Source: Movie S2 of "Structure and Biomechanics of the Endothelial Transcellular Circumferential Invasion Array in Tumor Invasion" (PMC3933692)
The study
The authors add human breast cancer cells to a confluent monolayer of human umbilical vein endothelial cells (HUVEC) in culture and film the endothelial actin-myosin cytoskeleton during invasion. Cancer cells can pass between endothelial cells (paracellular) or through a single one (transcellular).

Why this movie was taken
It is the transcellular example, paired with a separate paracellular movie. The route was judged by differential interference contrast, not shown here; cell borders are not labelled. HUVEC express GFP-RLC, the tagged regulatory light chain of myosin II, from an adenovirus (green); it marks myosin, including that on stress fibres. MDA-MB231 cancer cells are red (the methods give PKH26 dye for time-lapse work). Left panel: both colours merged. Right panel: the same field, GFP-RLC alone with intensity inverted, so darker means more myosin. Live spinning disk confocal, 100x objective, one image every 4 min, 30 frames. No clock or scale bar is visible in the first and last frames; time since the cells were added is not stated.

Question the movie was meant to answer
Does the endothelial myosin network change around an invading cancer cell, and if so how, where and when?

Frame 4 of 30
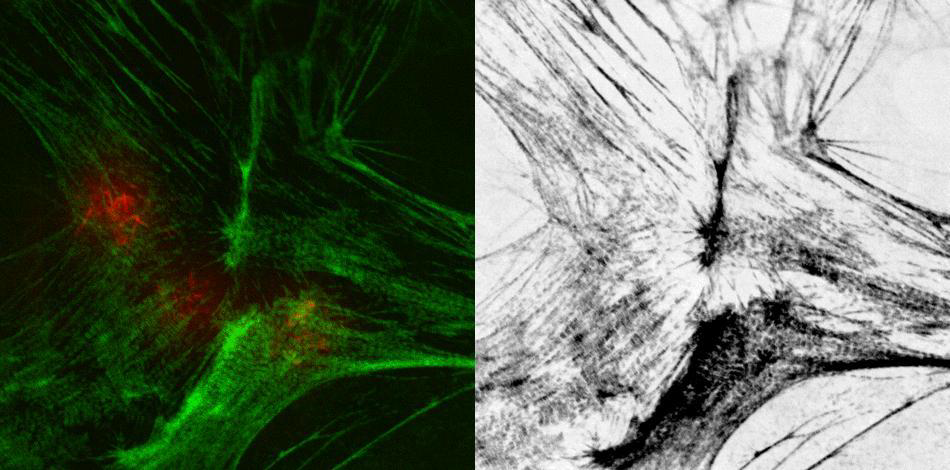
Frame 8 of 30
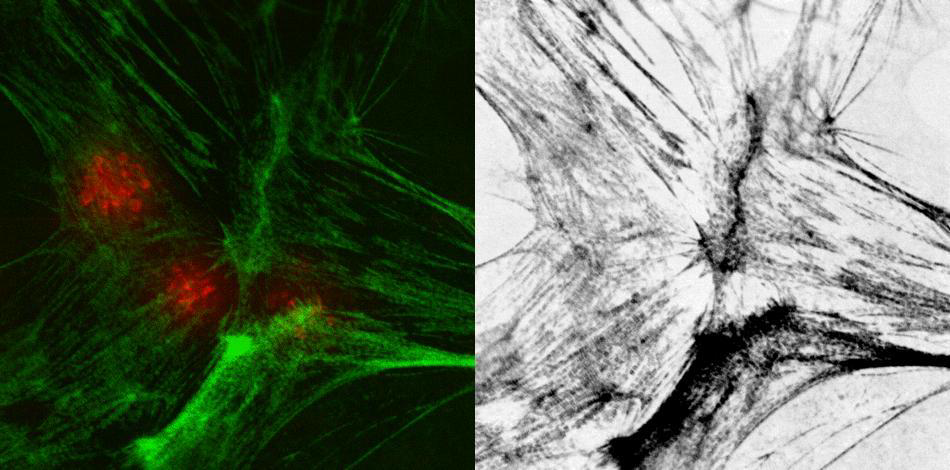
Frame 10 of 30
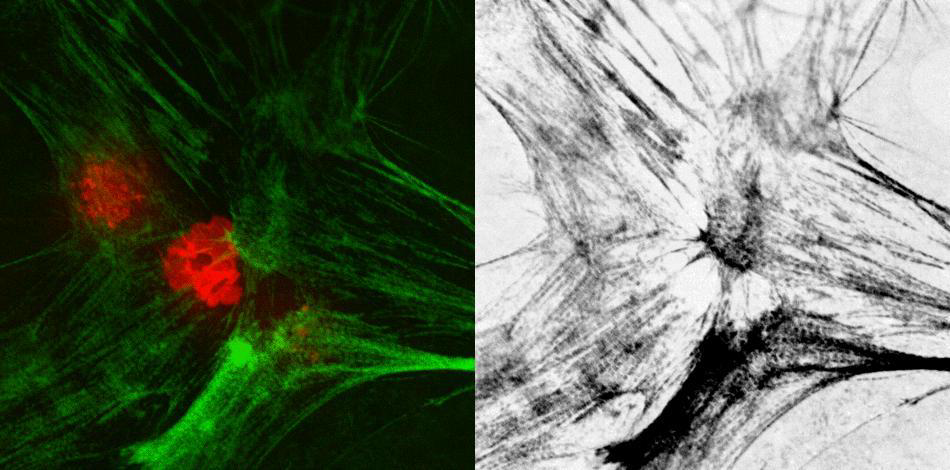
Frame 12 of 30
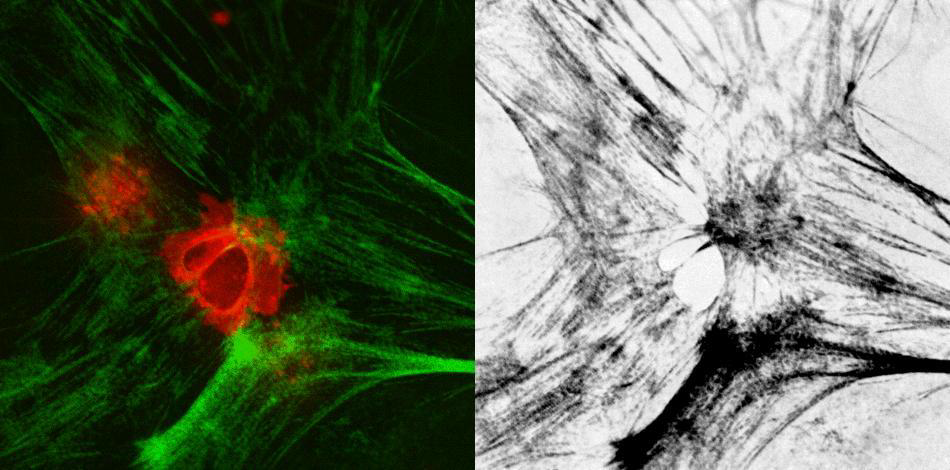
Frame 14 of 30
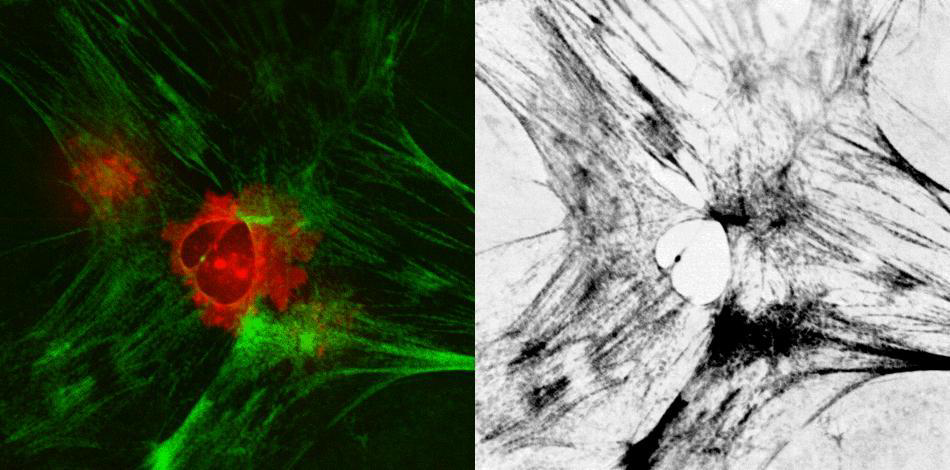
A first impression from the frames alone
The cancer cell spreads in the stress-fibre plane before a full-sized opening exists. Frames: by frame 10 a lobed dye sheet is already broad, while GFP-RLC shows only a small pale oval beside the focus. Sharp, GFP-free openings appear at frame 11, and the surrounding dye flange stays wider than the openings. Inference: a thin process may slip through a narrow site, spread under the endothelium, and the pore then dilates as the thicker cell body follows. The reverse order, with the pore fully dilated before spreading, fits less well. With one plane, the early sheet might still lie above the endothelium and indent it.

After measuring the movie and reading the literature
Cancer cell spreads wide, then hole grows
In the one event filmed, a breast cancer cell crossing a blood-vessel lining cell spread into a broad thin sheet, possibly underneath that cell, about 20 minutes before the hole it was using grew to half its final size.

What cannot be tested comes first. The movie has one plane, no label for endothelial cytoplasm or borders, and no substrate-contact signal. So the side on which the cancer cell spreads, the instant of breach, and whether spreading causes pore growth are all inferred. There is one event, with no replicate.

Within it, the order of two visible things is firm. Up to frame 9 the cell is a mottled, hazy patch like its neighbours; one frame later it is a crisp lobed sheet. The uninvaded neighbour and distant stress fibres do not sharpen at that moment, so this is not refocusing. The sheet reaches half its final area at frame 10-11, the GFP-free opening at frame 16-17. The 21-28 minute lag holds in 9 of 9 threshold pairs. Endothelial fibres persist across the flange.

The first reader's wording about frames 10-11 fails. Two pale ovals exist from frame 7, already at the display floor; at frame 11 their outlines smooth but the GFP level does not fall. Myosin-poor cytoplasm is also black, so GFP cannot date the breach. A dim red spot in the small oval at frame 10 (109 against 167) suggests a small pore in use, but the large oval is bright then.

Is the sheet basal? I favour it (0.75 from frame 12, 0.6 at frame 10), on crispness and continuity with the later flange. Two further tests gave little. GFP on newly covered ground fell more than in a surrounding ring in 17 of 21 frames, yet only 5 of 21 stand out from shifted-mask nulls. Red inside the opening is dimmer than a collar beside it, but until about frame 21 not dimmer than the whole flange.

Generality is doubtful. In the source paper, 4 of 4 printed transcellular stills (Figs 4A,C,E and S1D) show no visible skirt and often gaps, though with a cytoplasmic dye and at later stages. The authors print this movie with the flange visible in Fig. 1F but discuss the two pores and the breaking fibre; Fig. 1A-C shows thin protrusions in a small pore, and Fig. 6 draws no skirt.

The sequence is known nearby: uveal melanoma cells touch the substrate through a small junctional opening that then expands, and MDA-MB-231 cells start from one or two small holes, though spreading between rather than under cells. What is left as new is one timed transcellular example. Z-stacks with substrate-contact imaging would decide the side and the moment of breach.

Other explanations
1) Apical lamella at f10 indenting thin endothelium, breach later (0.35 for f10; 0.2 for later flange). For: one plane may include both faces of a thin cell; GFP cannot tell hole from myosin-free cytoplasm; GFP drop at f10-12 is within null; large oval at f10 not dim. Against: crisp rim unlike the apical neighbour, dim spot in the small oval at f10, continuous growth into the flange around undoubted openings. 2) Pore fully dilated first, then spreading (<0.05): opposed by 9 of 9 threshold pairs. 3) Focus drift (<0.05): neighbour and fibres do not jump. 4) Partly paracellular entry (0.15): borders unlabelled, DIC not shown; changes route, not order. 5) Threshold artefact (<0.03): threshold sweep, a check. 6) A broad skirt is peculiar to this cell (0.4): 4 of 4 printed transcellular stills lack one, though dye and stage differ.

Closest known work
Nearest: PMC4266671 (passages opened), uveal melanoma: a small junctional opening appears, protrusions pass through and contact the substrate, the opening then expands to cell size; transient projections run under the monolayer. Same order; differs in junctional route, cell type, and projections rather than a broad lasting sheet. PMC4183660 (passages opened), MDA-MB-231 into HUVEC: a ~2 um2 hole, sometimes a second, then a large void the cell spreads into. Same small-then-large, even two-hole start; its orthogonal views show cells between, NOT under, endothelial cells, which counts against assuming a basal skirt. PMC10238207 (passages opened), MDA-MB-231 through HUVEC on collagen: thin protrusions poke through junctional gaps and anchor, body passes and spreads hours later; opposite emphasis on spreading. PMC6433661 (passages opened): electron microscopy of transcellular breast cancer passage, fixed, order not given in passages read. PMC4737874, PMC5810271 seen only as search results. Left as new: a timed transcellular example with spread area and opening area measured separately.

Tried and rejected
Dating the breach by GFP loss: rejected, ovals at display floor from f7. Membrane-count (brightness) proof of a thin flange: failed against the whole flange. GFP-drop test for a lifted endothelium: first looked good against the ring (8 of 9), but weak against shifted-mask nulls (5 of 21 frames). Focus jump: rejected. S3/S4 as replicates: rejected. Hole-filling for the f10 core returned 0 px; replaced by the local-minimum measure. Off-target fibre correlation: inconsistent control. Areas left in pixels.

